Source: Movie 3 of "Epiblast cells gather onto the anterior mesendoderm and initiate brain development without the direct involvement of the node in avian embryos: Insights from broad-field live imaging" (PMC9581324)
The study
The authors sparsely label epiblast cells across a broad area of cultured chicken embryos with EGFP, by electroporating the Supernova vectors, and film them live to study cell behaviour in the anterior epiblast during early brain development. Other experiments in the paper add tissue grafts.

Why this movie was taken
It is the tracked version of the Movie 2 recording, with no graft described. Greyscale is EGFP fluorescence; bright dots are labelled cells. Coloured lines are cell trajectories covering more than 8 consecutive frames; their colours are random and only separate individual tracks. The straight line marks the axis of the node-derived anterior mesendoderm (AME); the legend calls it magenta, but it is cyan in these frames. Single panel, stages 5–8. The source recording was taken at 10 min intervals; the printed number (0000–0079) appears to be a frame counter. No scale bar is visible and orientation is not labelled.

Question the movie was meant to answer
How do labelled epiblast cells move over time relative to the AME axis, and does this differ between regions of the field?

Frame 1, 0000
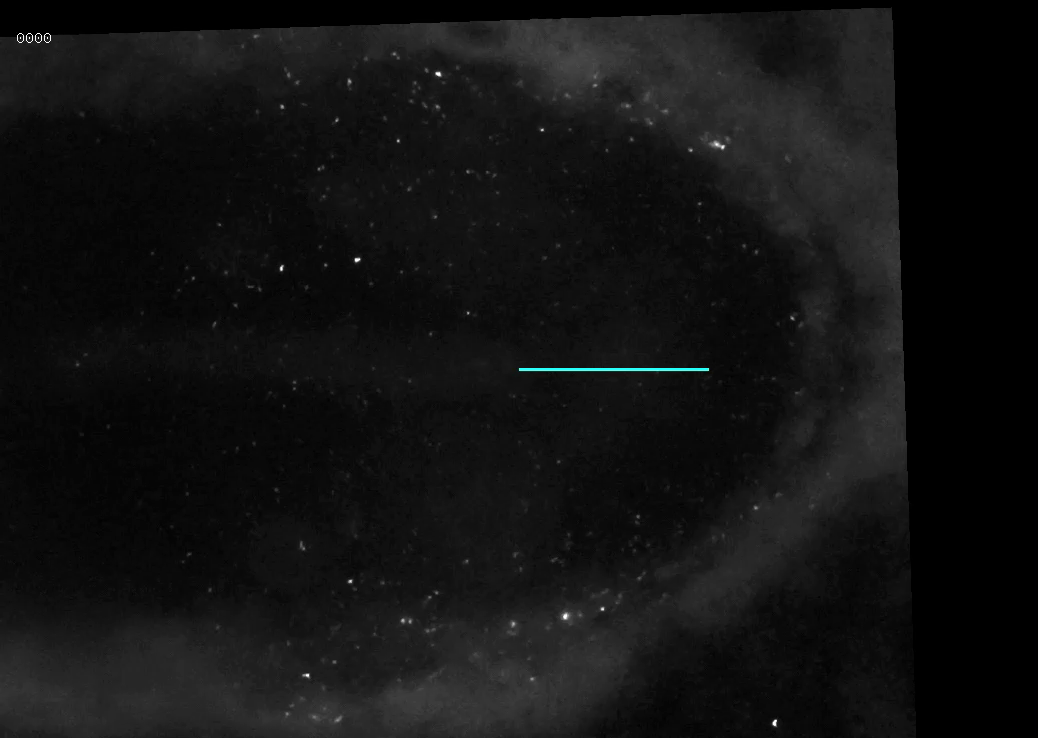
The subject is the epiblast, the continuous epithelial sheet of a chick embryo at about stage 5, from which the neural plate and surface ectoderm arise. From other work, the node sends the AME forward beneath this sheet as midline tissue (prechordal and notochordal), which provides signals to the overlying prospective brain. Supernova vectors switch on strong EGFP in only a few electroporated cells, so each bright dot is roughly one cell or a small cluster, reporting how its patch of sheet moves; the unlabelled neighbours are there but unseen. The tracking asks whether these cells move relative to the AME axis, and whether regions differ: cells could converge on the midline, be carried along it, or spread away, by active rearrangement or by passive transport as the embryo deforms.

At the start, labelled cells lie scattered on both sides of the axis, with few beside the line itself and brighter groups toward the lateral margins. The rounded, hazier rim is probably the area opaca bounding the anterior area pellucida, and the faint midline band leading to the line is probably the primitive streak and node region, so anterior lies toward the rounded end. No trajectories exist yet, so this frame gives starting positions only, with no evidence of movement and no visible neural folds.

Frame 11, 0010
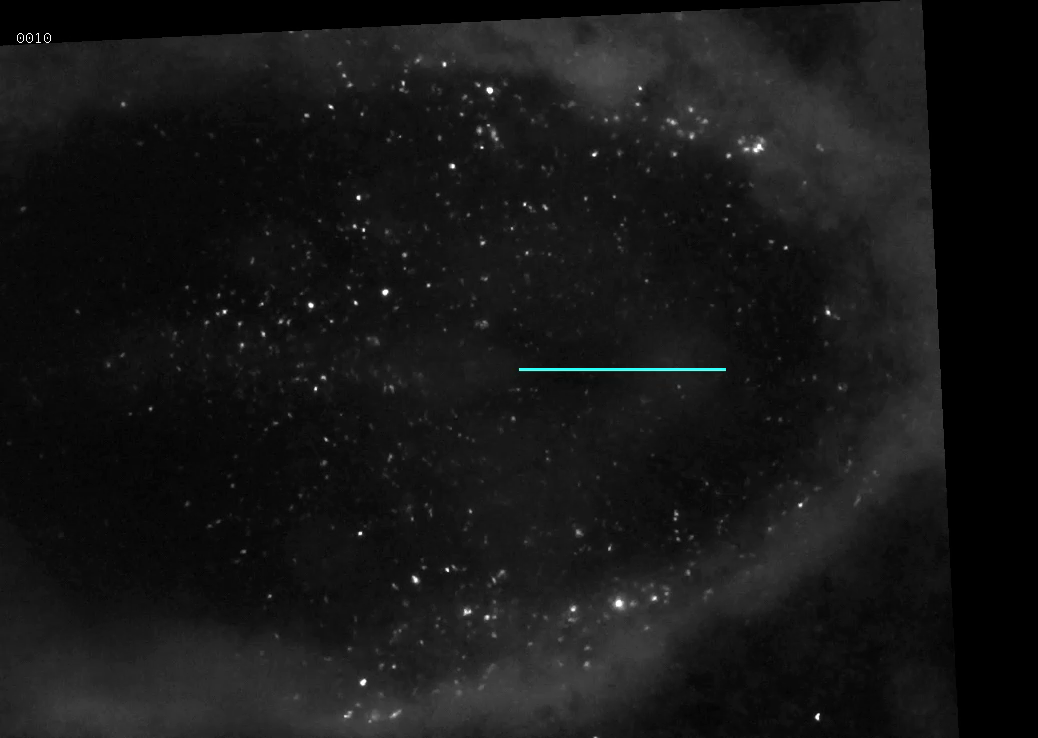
The epiblast is converging on the midline while the axis beneath it elongates, and the convergence differs by region. Bright cells posterior to the AME and to one side of it move steadily inward. Their counterparts across the midline also approach it, more modestly, as do groups near the lateral margins. Cells ahead of the AME tip barely approach the axis, so the medial flow is strongest posterolaterally. Neighbouring cells keep roughly their relative positions, which suits movement of a coherent sheet; active intercalation or pulling by deeper tissue could both drive it.

The marked AME axis lengthens by about a tenth over roughly 100 minutes, if each count is 10 minutes, consistent with continued AME extension. The apparent anterior drift of most cells is largely re-registration to the AME base, so it is not evidence of forward migration.

Many more cells become detectable throughout the sheet, most likely because EGFP is accumulating, although division may contribute. No trajectories are drawn yet.

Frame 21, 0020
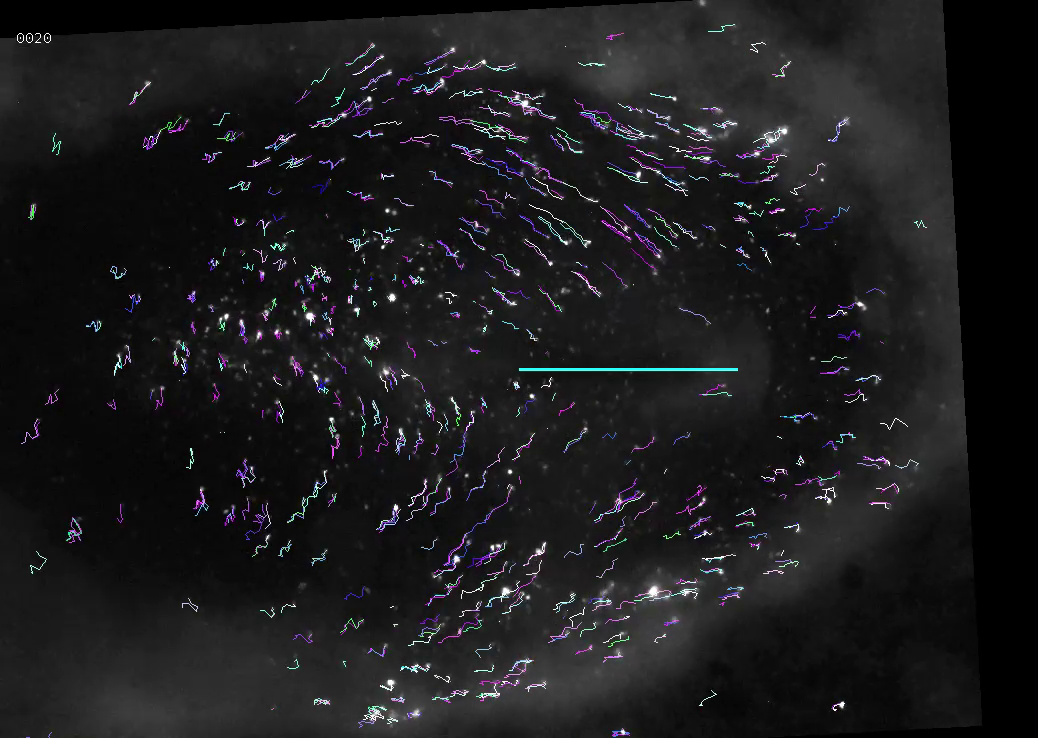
The epiblast beside the AME is now clearly flowing obliquely toward the midline and forward, and the tracks show that this movement is regional. On both flanks, neighbouring cells follow long, nearly parallel paths that slant toward the AME. On one posterior flank, cells still move almost straight inward. At the opposite posterior margin, some move forward and slightly outward, so convergence is neither uniform nor perfectly symmetric. The fastest closing of the two flanks has shifted from behind the AME base to beside the AME.

Cells around the presumed node and streak mostly jitter in place relative to the AME base, but that stillness hides a retreat: in the dish, base and cells move backward together by about a tenth of the AME length. The tissue beside the AME therefore already separates from the streak cells, by roughly 16% of the AME length, so axis elongation has begun. Ahead of the AME tip, the short forward paths are mostly re-registration, but the flank cells move further and inward, so real tissue flow adds to that drift.

The AME axis lengthens by about 6%, and a rounded haze sharpens at its tip, possibly thickening anterior neural plate or an early head fold. Aligned neighbours suggest collective movement, perhaps towards tissue gathering over the AME; the tracks alone cannot show whether the AME attracts these cells.

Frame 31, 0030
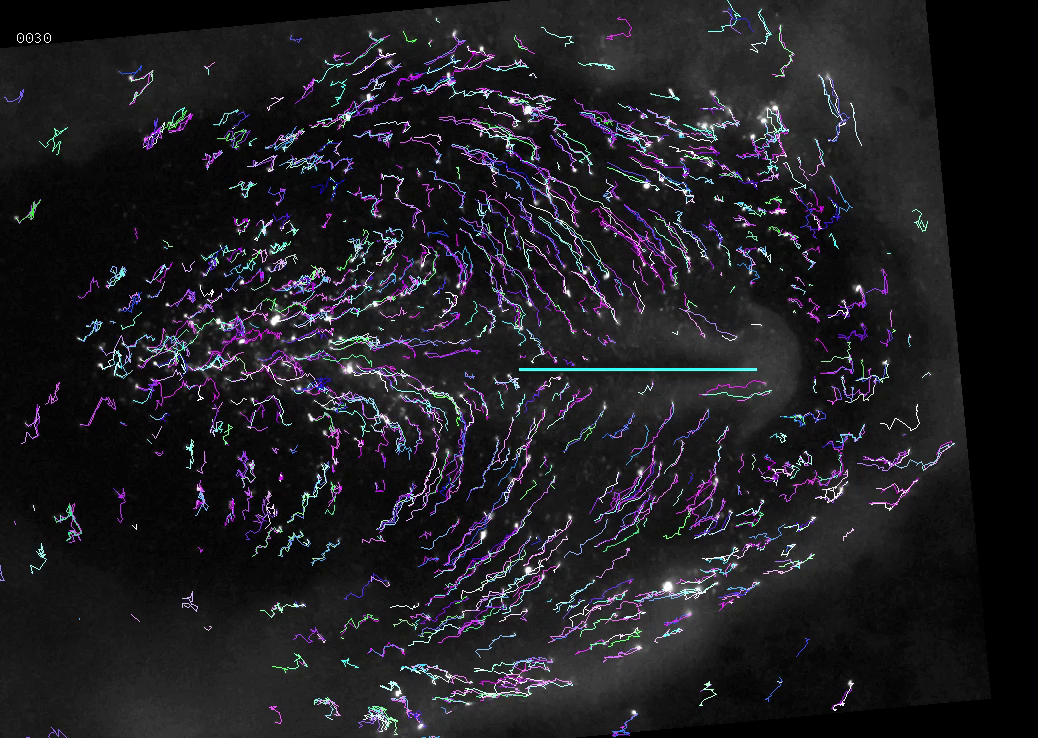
The sheet keeps extending both ways along the axis, and relative to the AME base the node and streak region now runs backward. Bright midline cells that hardly shifted on the tracks earlier make long runs away from the AME. This looks like a sudden start, but in the dish these cells retreat at about the same pace as in the previous interval. What changed is the AME base, which had been retreating with them and has now stopped. Axis elongation is nevertheless quicker: tissue beside the AME and streak cells separate by about a fifth of the AME length, against roughly 16% before. Paths behind the AME bend as cells first approach the midline, then turn backward. Beside the AME, tissue still slants inward and forward, so the two flows part near the AME base. The direction fits node regression, known at these stages, with convergence feeding axial elongation; intercalation, passive towing by regressing midline tissue, or both could drive it.

The AME lengthens by about 9%. The crescent at its tip becomes sharp and advances, and paired hazy bands flanking the AME now join it with a darker midline between them, probably the anterior neural folds beginning to rise behind an early head fold. Much of the sideways drift ahead of the tip reflects rotation during re-registration, so anterior cells show little true convergence.

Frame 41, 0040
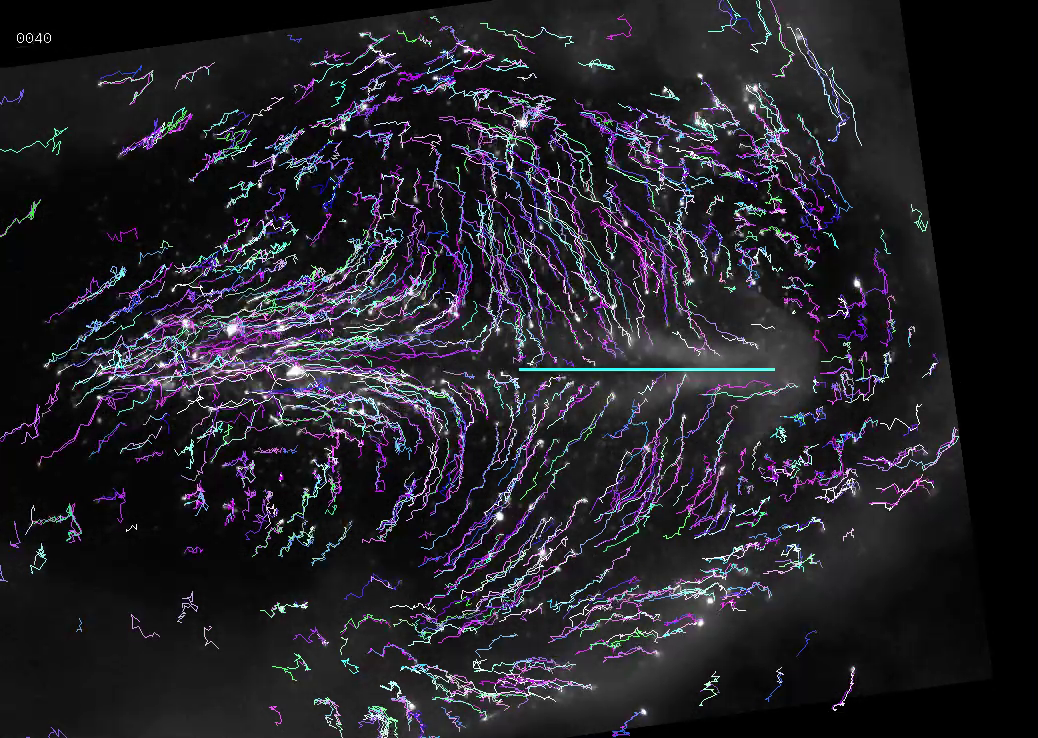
The anterior neural folds are drawing together over the AME while the midline elongates mainly posteriorly. The paired hazy bands beside the AME brighten and close into a narrow V pointing toward its tip; near the front of the AME the gap between them falls from roughly a fifth of the AME length to about a tenth. Both flanks keep closing on the midline beside the AME, more slowly than before, so converging epiblast probably supplies these folds. The crescent ahead advances with the AME tip (AME length up about 8%), consistent with a growing head fold, and cells in front of it show no clear convergence.

Behind the base, the backward flow has become a steady stream. Two bright cells near the presumed node and streak move away from the AME at an almost constant pace, covering two to three times the distance the tip advances. Cells from both flanks curve into this stream and gather into nearly parallel paths, a convergence-and-extension pattern that fits continued node regression. Between the stream's two halves a midline strip with few labelled cells extends backward from the AME base for about two thirds of the AME length; it could be newly laid notochord and floor plate left by the node, but that is a guess.

The low-motion zone lateral to the streak persists on one side, while cells across from it join the stream more broadly. Re-registration rotation explains a good part of this difference, and part of the more direct inward turn on one flank.

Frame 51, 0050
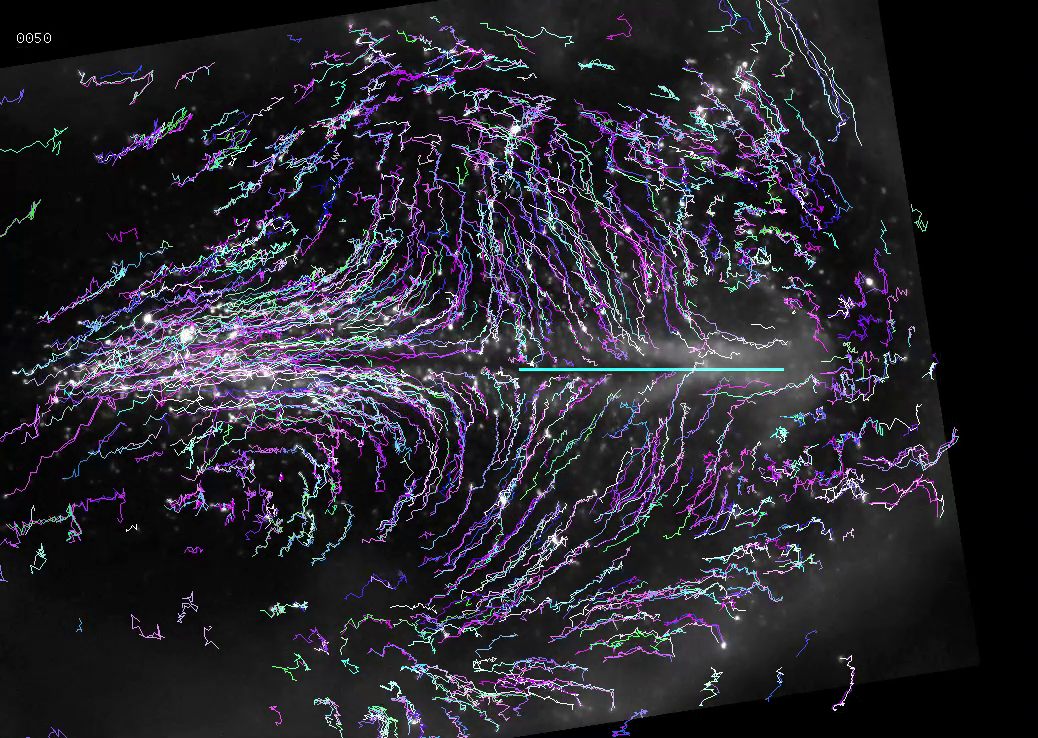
The anterior neural folds now appear to meet over the front of the AME, and the embryo keeps elongating behind the node while the AME itself slows, lengthening only about 3 to 4% compared with roughly 8% before. Near the AME tip the two hazy bands merge into one bright midline mass, and farther back they still diverge in a V, so the forebrain or midbrain folds are probably coming together first; a flat projection cannot show whether they have fused. Cells nearing the midline beside the anterior AME bend forward and run almost parallel to it, so prospective brain tissue is probably both gathering and extending. Farther out, the flanks close at less than half their earlier rate. A bright cell ahead of the tip moves forward about as far as the tip does, with little convergence, suggesting that this anterior tissue is carried forward together with the tip.

Two bright clusters in the posterior stream keep moving backward and cover four to five times the distance the AME tip advances. Re-registration adds to that run, but not enough to account for all of it, so continued node regression remains the best explanation. Flank cells still curve into the stream, and the poorly labelled midline strip behind the AME lengthens with it. A third bright cluster on the midline fades into haze early on; it may be leaving the focal plane, and ingression through the streak is only a guess.

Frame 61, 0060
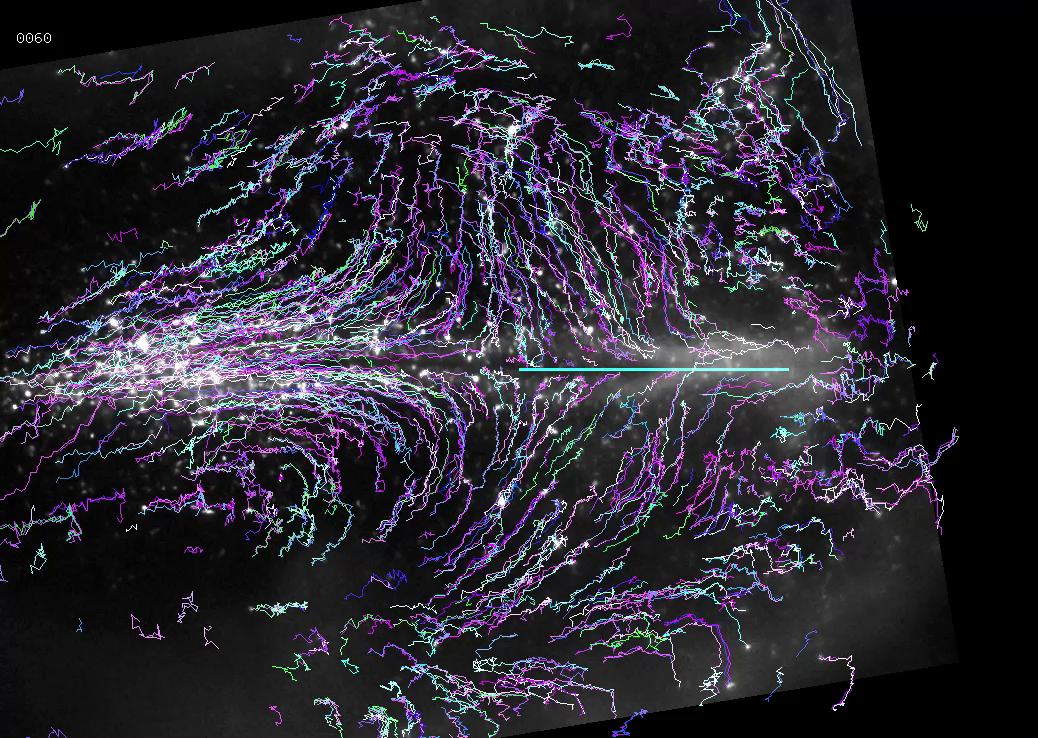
The sheet is now lengthening at both ends while the marked AME barely extends, by only about 2%. Bright clusters in the posterior stream still recede from the AME base at a fairly even pace. Half or a little more of that separation comes from the AME moving forward in the dish rather than from cells moving back, but the embryo elongates either way. Continued node regression fits, with convergence as a probable contributor. The stream brightens gradually and more than cells elsewhere, probably because EGFP keeps accumulating and labelled cells crowd together on the midline.

Anterior tissue now outpaces the AME tip: midline paths on one flank extend forward, and a bright cell ahead of the tip advances about five times as far as the tip. My idea that this tissue simply travels with the tip no longer holds. Forward growth of the neural plate or head fold, whose haze also advances, is a likely cause.

Bright cells farther out beside the AME hardly approach it, and the outermost anterior ones drift slightly outward, so convergence there has nearly stalled, perhaps because the prospective brain tissue is largely gathered into the apposed folds. Behind the AME base, by contrast, the flanks still close on the midline almost as fast as before, so the posterior convergence outlasts the anterior one.

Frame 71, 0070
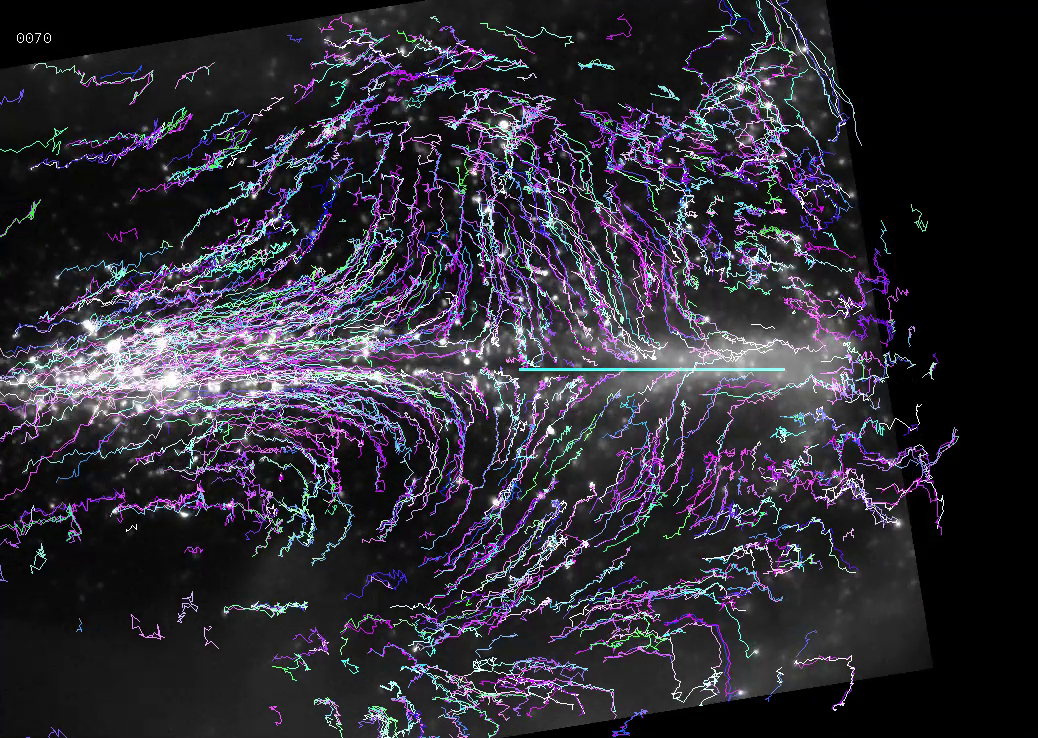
The embryo is still elongating behind the AME, though more slowly, and the AME itself has stopped lengthening: its marked length falls by 1 to 2%, within measurement error. The stretch is concentrated in a zone behind the base. Cells just behind the base recede from it by only about 1 to 3% of the AME length, while the posterior stream recedes by about 13%, nearly uniformly. The tissue between them is therefore being drawn out, although a few bright midline clusters recede about half again as far as more lateral ones farther back. This pattern fits a regressing node laying down axis, as known at these stages. For the farther clusters, most of the recession reflects the AME moving forward in the dish, so the tracks cannot show which end does the work.

Beside the AME, convergence has now essentially stopped, and bright flank cells hold their distance or shift slightly outward. Behind the base, the flanks still close on the midline. Haze stays bright along the anterior AME, so the folds of prospective brain tissue probably remain apposed there. One cell ahead of and lateral to the tip still moves forward while the tip does not, supporting continued anterior growth, perhaps of the head fold.

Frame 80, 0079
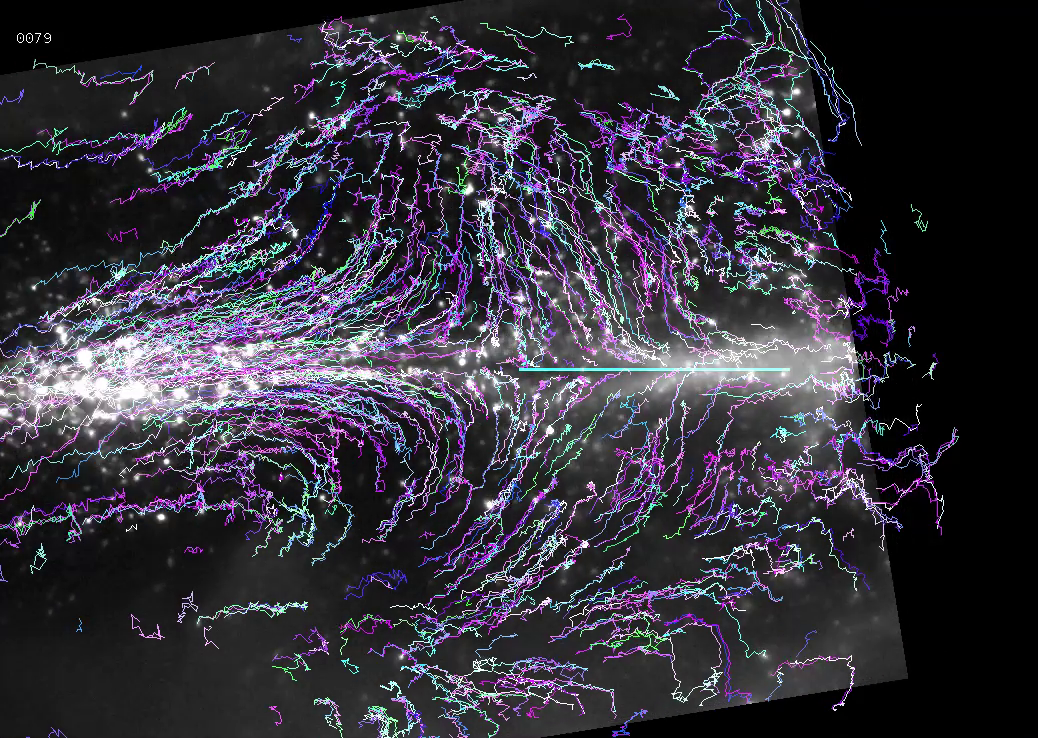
The embryo keeps elongating behind the AME, but in the dish this is now mostly the AME and its neighbouring tissue advancing, with only a small remaining backward movement in the posterior stream. Bright clusters there recede steadily from the AME base, and re-registration for the forward-moving AME accounts for roughly three quarters or more of that separation. This weakens my emphasis on node regression for this late phase; the axis could be pushed forward by tissue extending between the clusters and the AME.

The AME regains only 1 to 2% of its length, so it has plateaued. Flank cells beside its base hold almost fixed positions relative to it, confirming that convergence there has ended and that the flanks travel with the axis. Behind the base the closing of the two flanks has now largely faded too. Haze persists along the anterior AME as one bright midline band, consistent with apposed, probably thickened neural folds of the prospective brain, but now reaches the edge of the recording, so further head-fold growth cannot be judged.

Together, the tracks show regional flows: inward and forward beside the AME, inward then backward behind it, with little convergence ahead.

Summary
The chick epiblast behaves as a coherent sheet whose regional flows bring prospective brain tissue towards the AME and lengthen the axis behind it. At 10 min per count the movie spans about 13 h; the original study gives about 9 h for its stage 5–8 tracks (PMC9017232), so the late frames may run beyond stage 8.

From 0000 to 0020 (about 3 h), cells on both flanks of the AME move inward and forward in nearly parallel groups. Cells near the presumed node and streak seem to jitter, but from about 0010 they and the AME base are retreating together in the dish, and elongation has begun. From 0020 the base stops retreating, and those midline cells stream backward on the tracks; flank cells behind the base curve into the stream. This suits convergence and extension with node regression, known at these stages. Elongation is fastest around 0030–0050 and then slows to about half.

Paired hazy bands, probably the neural folds, appear beside the AME by 0030, close into a V by 0040 and meet over its front by 0050, behind an advancing crescent that is probably the head fold.

The AME lengthens by roughly 40%, mostly before 0050, then plateaus. Lateral convergence beside it nearly stalls by 0060 (10 h) and has ended by 0070; behind the base it lasts until about 0070. Late posterior separation mostly reflects the AME and its neighbours advancing in the dish.

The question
Labelled cells do move relative to the AME axis, and their movement clearly differs by region. Beside the AME, both flanks converge on it, and those near its anterior part turn forward along it. Behind its base, cells approach the midline and then run backward. Ahead of the tip and at the outer margins, paths are short or irregular, with little convergence. Frames 0020 and 0040 show this best; 0060 and 0079 show convergence ending.

The movie answers the descriptive question clearly for this one embryo, but speeds only partly, because re-registration adds drift and there is no scale. Without a graft or perturbation, it cannot show whether the AME attracts the cells; in the original study, AME grafted elsewhere did draw surrounding epiblast toward it (PMC9017232).

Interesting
1. Flank cells that start as neighbours near the AME base part, some forward and others backward (0040). This divide probably foreshadows the boundary between brain and spinal cord: in other tracked chick embryos, spinal cord precursors moved to the midline and then backward while brain precursors moved forward (PMC10884098). The parting is clear; fate was not read here. Photoconverting cells on either side and staining later for OTX2 and HOX proteins would test it.

2. Beside the AME, lateral convergence and AME lengthening fade together, mostly between 0040 and 0060, as the neural folds meet, while convergence behind the base continues. They might be mechanically coupled, or both follow developmental stage. I am moderately sure of the timing, but not of cause. Removing or severing the AME, or locally blocking epiblast actomyosin, while tracking the other tissue would separate these possibilities.

3. The posterior flanks differ around 0020–0040: one forms tight, hooked arcs beside a quiet zone, while the other joins the stream broadly. Rotation of the axis explains roughly half of the difference in backward speed, and the speeds even out by 0050. Differences between sides, and between embryos, also occurred in the original study (PMC9017232), so left–right asymmetry at the node is only one option. Confidence is low. Several embryos of known orientation, tracked in a fixed frame, would show whether it recurs.

